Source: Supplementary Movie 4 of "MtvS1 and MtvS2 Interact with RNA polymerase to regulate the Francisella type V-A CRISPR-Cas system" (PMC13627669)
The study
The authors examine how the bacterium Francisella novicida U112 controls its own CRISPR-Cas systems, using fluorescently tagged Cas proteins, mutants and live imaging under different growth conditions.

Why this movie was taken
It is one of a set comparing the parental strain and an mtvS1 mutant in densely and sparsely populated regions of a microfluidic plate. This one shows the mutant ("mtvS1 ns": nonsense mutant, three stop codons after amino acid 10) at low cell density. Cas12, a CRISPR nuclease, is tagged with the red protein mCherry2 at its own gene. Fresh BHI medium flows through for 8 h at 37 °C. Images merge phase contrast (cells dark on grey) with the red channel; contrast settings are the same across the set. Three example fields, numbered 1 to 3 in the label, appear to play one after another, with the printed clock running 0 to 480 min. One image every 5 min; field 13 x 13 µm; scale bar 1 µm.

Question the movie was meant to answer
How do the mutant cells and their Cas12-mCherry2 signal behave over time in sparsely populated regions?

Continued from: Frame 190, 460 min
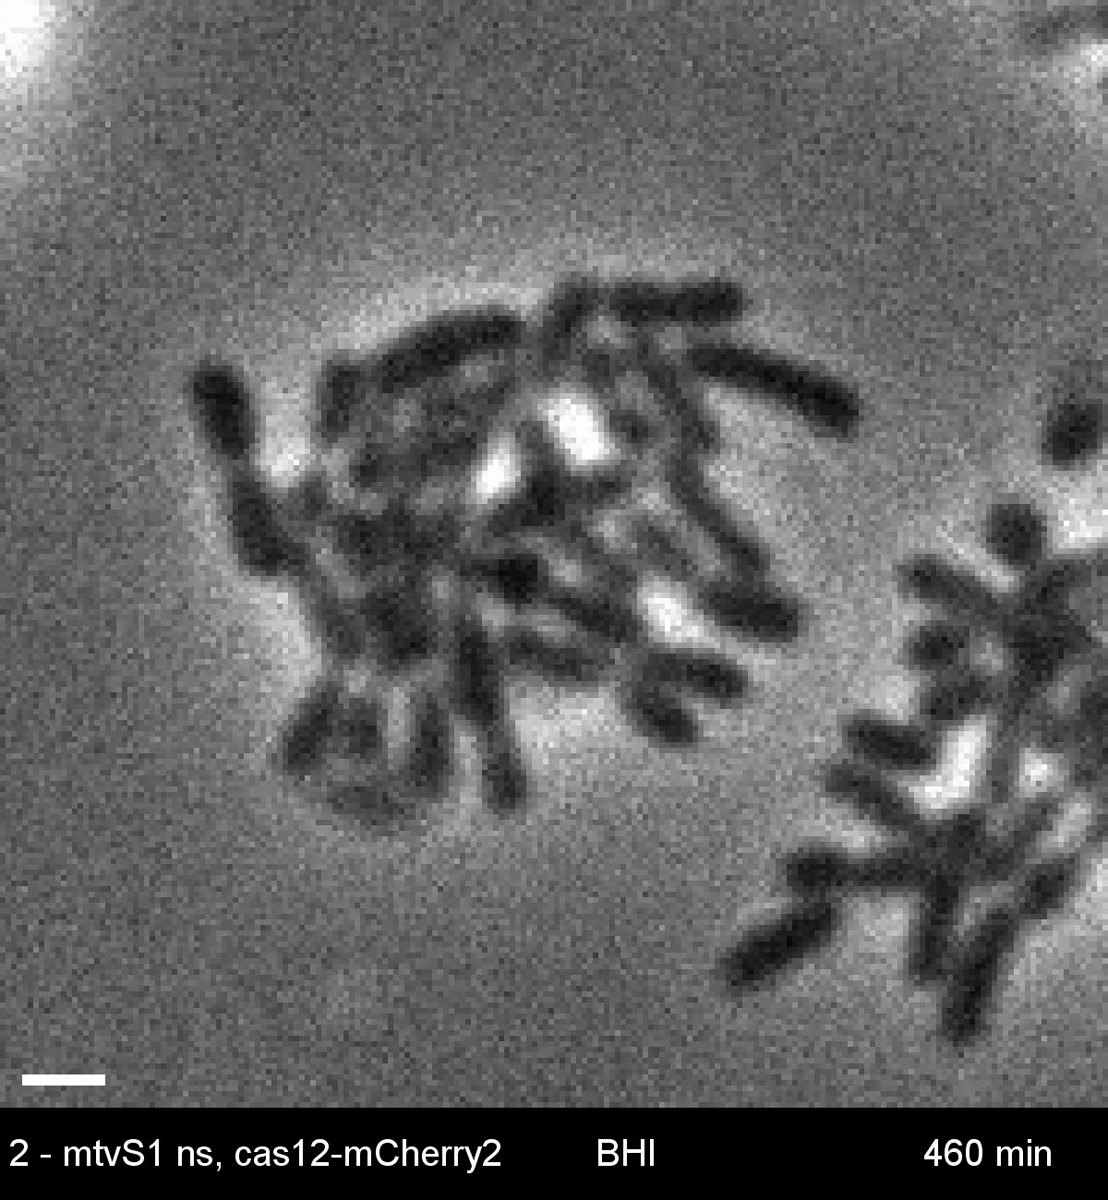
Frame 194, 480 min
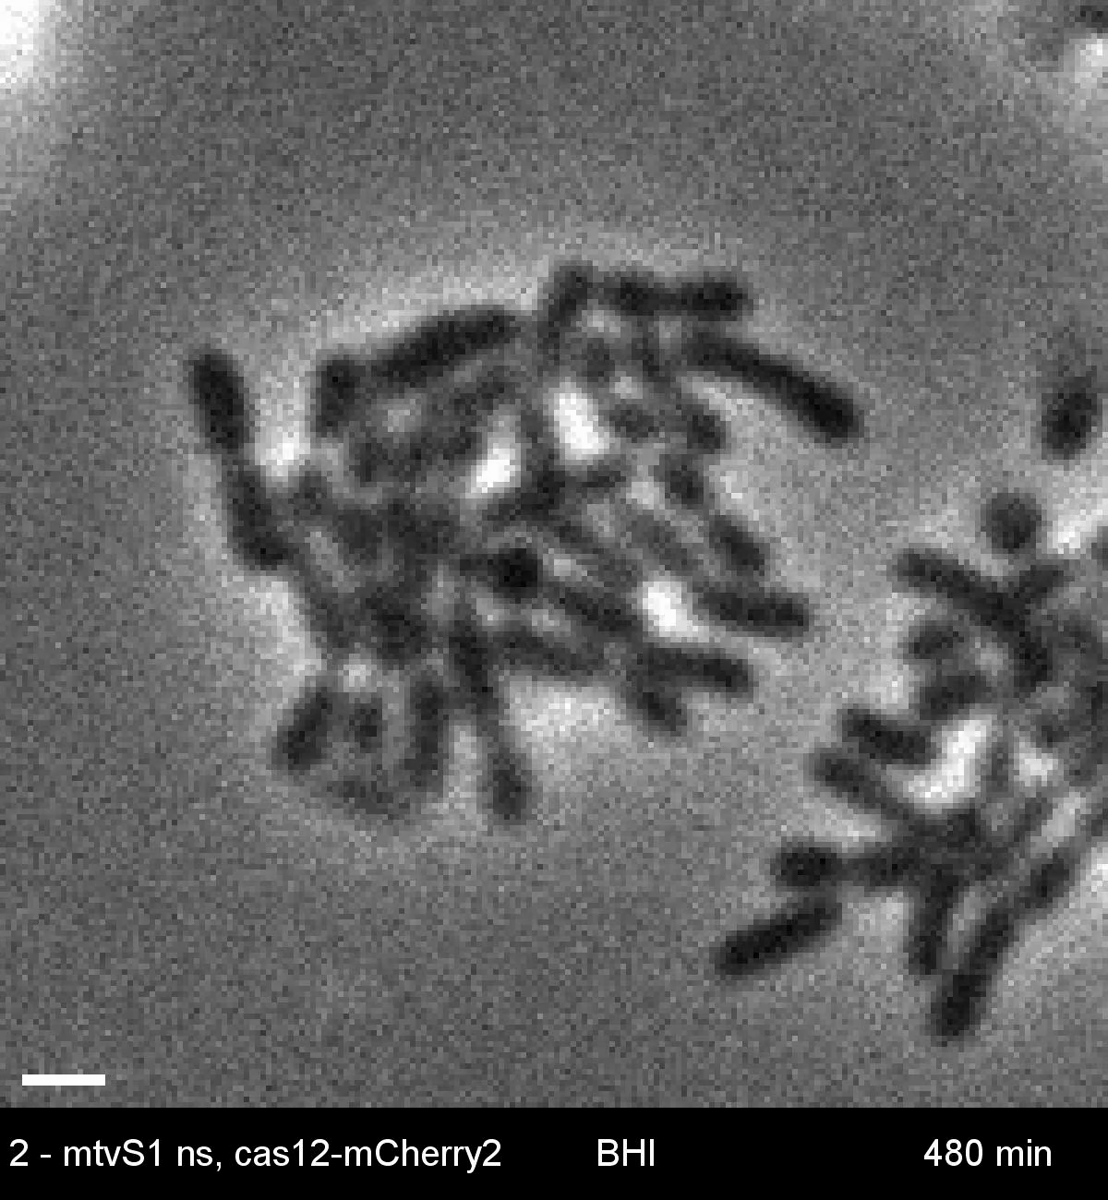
The second mutant colony finishes its eight hours still dividing but with almost no net expansion: its footprint stays essentially flat over these last 20 minutes. The right-flank rod that had reached about 1.85 µm narrows near its middle by 470 min and is two distinct short cells by 480 min, their axes slightly offset as they hinge at the new poles. The rod above it, at roughly 2.2 to 2.3 µm, still shows no clear separation and hardly lengthens. A shorter relative dividing first again argues against one fixed division length. The topmost rod develops a clearer mid-cell constriction, so it is probably close to splitting. Divisions can thus finish after elongation has slowed, because a cell completes a septum it has already begun.

In the neighbouring cluster, the round cell stays in place and keeps its outline, which fits an upright, attached cell, though a truly rounder newcomer remains possible.

Cas12-mCherry2 ends at background in the core, periphery and neighbouring cluster. A second lineage therefore repeats the first: hours of growth, then a slowdown, with Cas12 below detection at this contrast. Whether MtvS1 normally changes that level still requires the parental movie.

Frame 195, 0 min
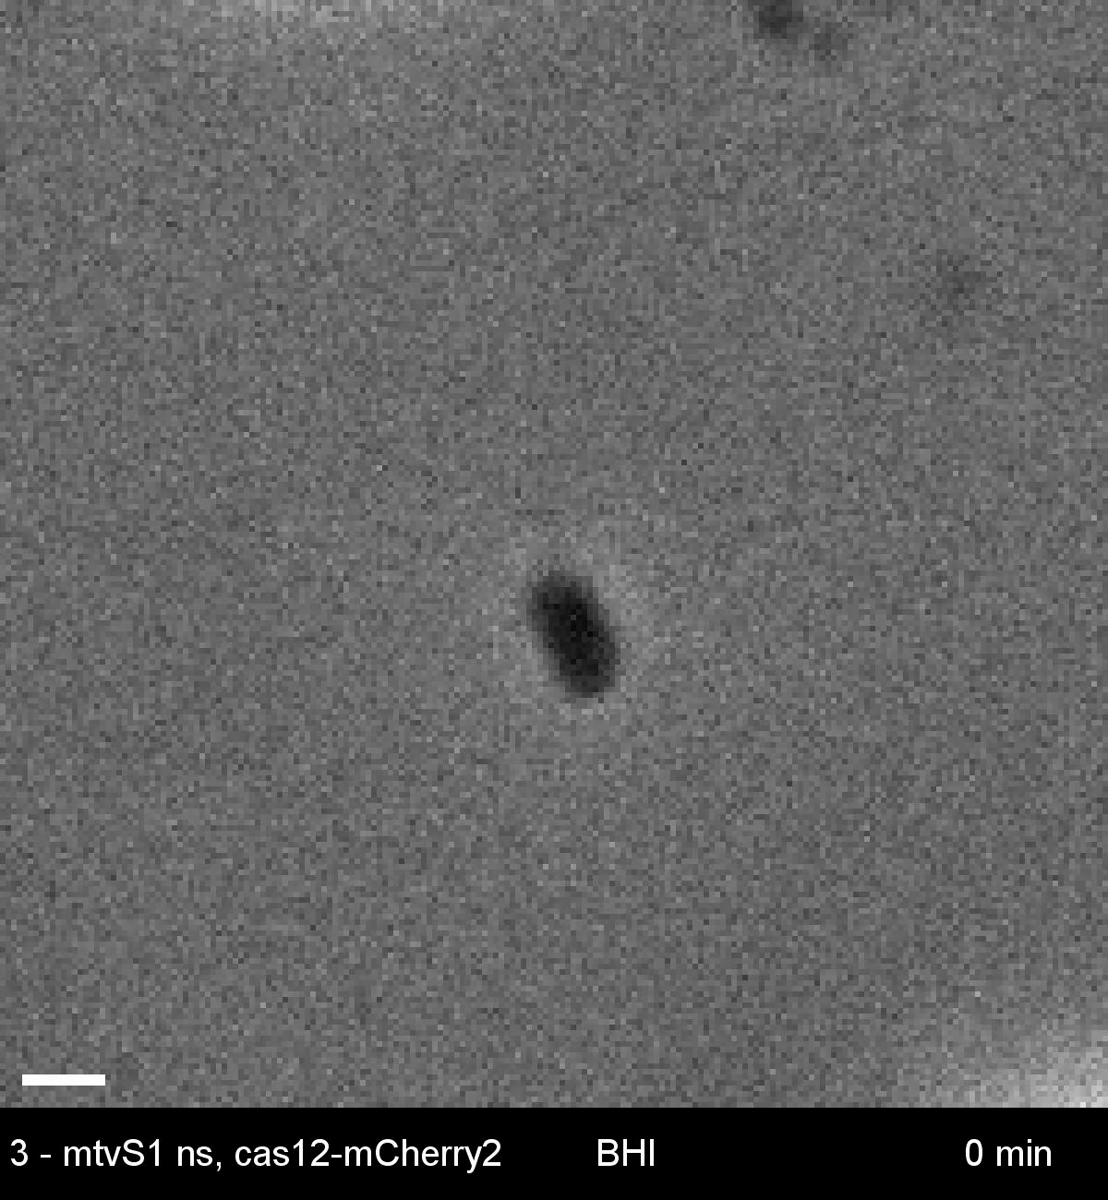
A third, independent mutant founder now begins the same test, so the second colony has not dispersed; the field has changed and the clock is back to 0 min. This *Francisella* cell is a stout rod, about 1.5 to 1.6 µm long and 0.7 to 0.8 µm wide, between the two earlier founders in length but broader than the second. Its evenly phase-dark body suggests an intact cell, and no mid-cell constriction is visible, so division is probably not imminent. The extra breadth could be real variation in cell size or a slight tilt or focus difference.

Cas12-mCherry2 is at background, so all three founders start with Cas12 below detection, before any growth in this field. A dark body at the field's margin is probably another cell, and a faint smudge nearer the founder may be an out-of-focus cell or debris. Local density is therefore low, though the founder may not be entirely alone.

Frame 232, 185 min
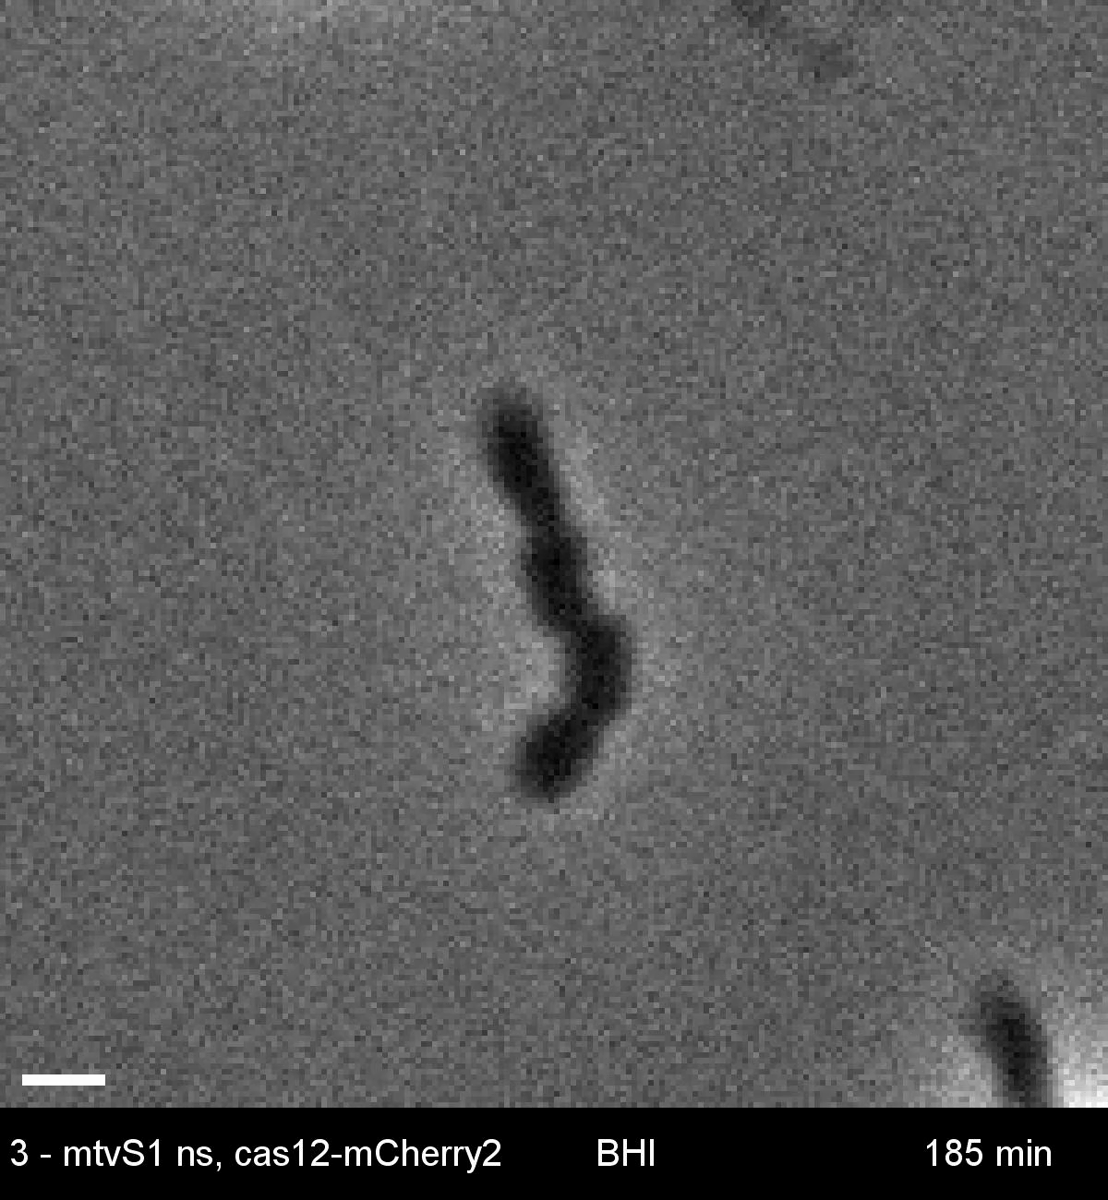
The third mutant founder starts slowly but then grows at the earlier pace, becoming a four-cell chain by 185 min without visible Cas12-mCherry2. It lengthens from about 1.6 to 2.4 µm over the first 90 min, still undivided, and is a clearly pinched pair only at 125 min, later than either previous founder. From 90 to 185 min, total length rises to about 5.5 µm, again a doubling time near 80 min. A lag while adapting to attachment or fresh medium could explain the slow start, although tilt may have distorted its initial length.

The lower sister bends at mid-cell by 155 min and is a hinged pair by 185 min; the upper sister, similarly long, lags slightly and is now deeply constricted.

The faint smudge is gone by 60 min, so it was probably unattached. A neighbouring rod advances in from the margin from 125 min, probably pushed by growth beyond view. Cas12 stays below detection in every cell, so a third lineage starts out like the other two.

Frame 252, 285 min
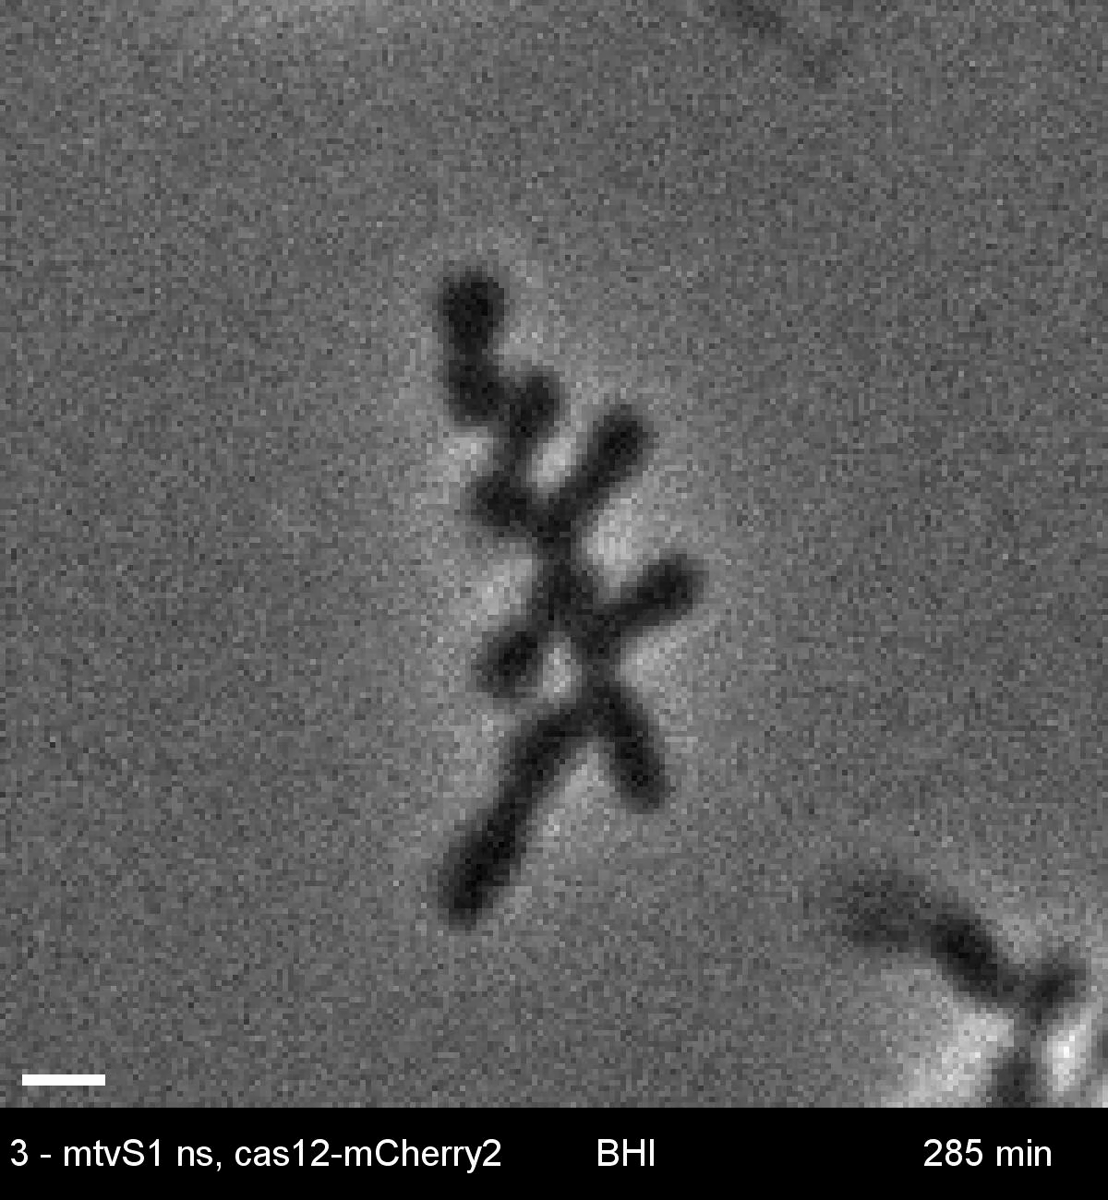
The third mutant colony is in steady growth, going from four cells to eight, with three of those already pinching again by 285 min. Summed length rises from about 5.5 to 12.5 µm, a doubling time near 85 min, so the slow start was a lag rather than a lasting defect.

Division order again varies. The top rod, the longest at 185 min, splits first, by 220 min; the two middle rods follow around 235 min; the lowest elongates past 2 µm and splits only by 270 min, although it and the rod above it are sisters. Both daughters of the top rod pinch again by 285 min, about 65 min after their separation, as does the lower daughter of the second rod. Each division adds a polar hinge, turning the chain into crossed arms.

The neighbouring cluster divides too; its blurred end probably tilts off the surface. Cas12-mCherry2 stays at background in both groups, so active growth still brings no visible accumulation.

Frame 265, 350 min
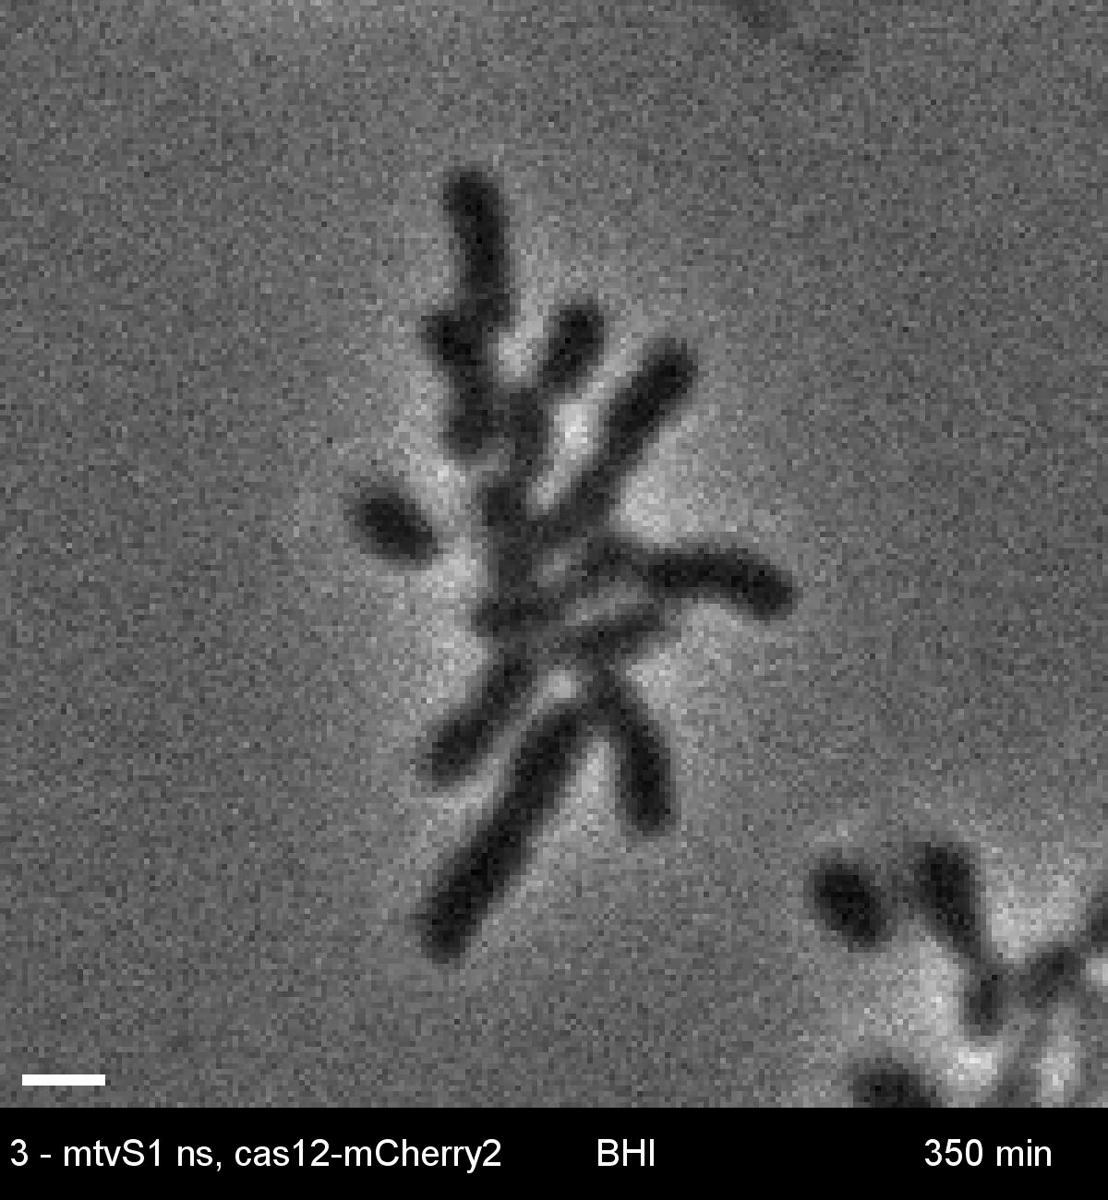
The third mutant colony continues to grow and divide, from eight cells to roughly 13 or 14 attached ones, with no visible Cas12-mCherry2. The pinched top pair is two hinged rods by 320 min; the upper one lengthens from about 1.1 to 1.8 µm over the interval, close to the earlier doubling time. The right arm separates from the core by 320 min, and its outer rod is bending near mid-cell by 350 min. A rod beside the upper chain splits by about 340 to 350 min. Interior cells, meanwhile, swing from crossed arms into nearly parallel rows, probably because elongation pushes between lingering contacts. The long lowest rod lengthens only modestly to about 3.2 µm; it may be an end-to-end pair.

A short cell appears beside the colony between 330 and 340 min and stays, either delivered by flow or shed nearby. The neighbouring cluster's blurred end becomes a sharp, compact cell at the same time, supporting a tilted cell settling. Cas12 remains below detection in attached and isolated cells alike.

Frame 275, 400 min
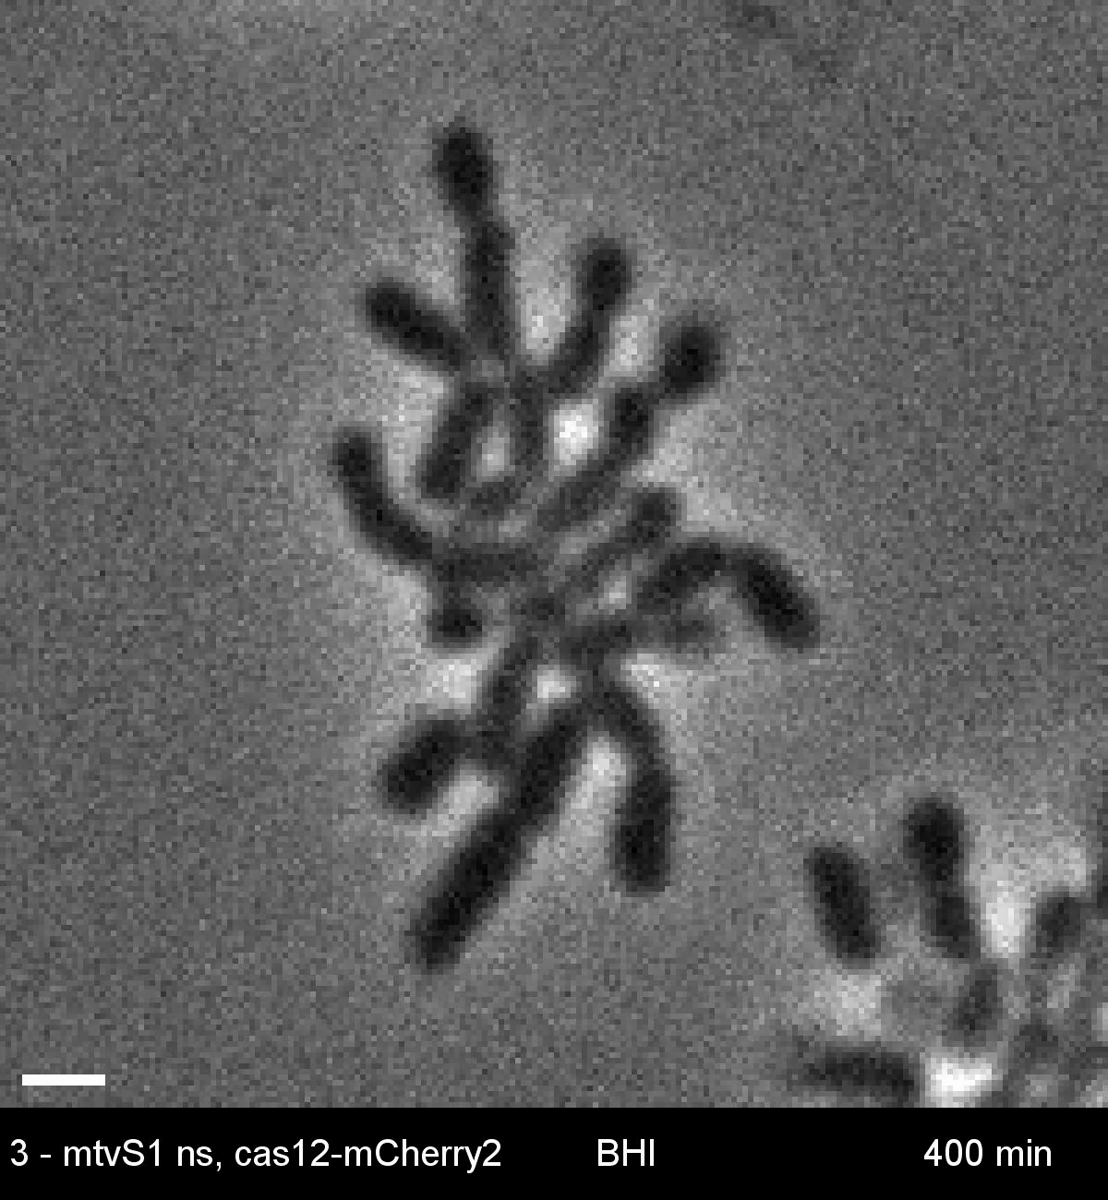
The third mutant colony passes through a burst of divisions, rising from 13 or 14 attached cells to a little over 20, still without visible Cas12-mCherry2. The lower-left rod separates by 360 min, the bending right arm by about 365 to 375, and the upper-right arm by 385 min. Both rods of the upper chain split too, about 50 to 65 min after their own separation; one daughter swings outward while its sister turns inward, so the new pole again acts as a hinge. The long lowest rod now shows a notch, favouring the end-to-end pair I suspected.

The short newcomer lengthens from about 1.1 to 1.6 µm, so it is viable and growing, and bends as it meets the expanding core, perhaps under pressure. In the neighbouring cluster the compact cell elongates, while a blurred body appears beside it, probably a tilted cell.

Interior rods crowd and overlap, yet Cas12 stays below detection, so this third lineage still matches the others.

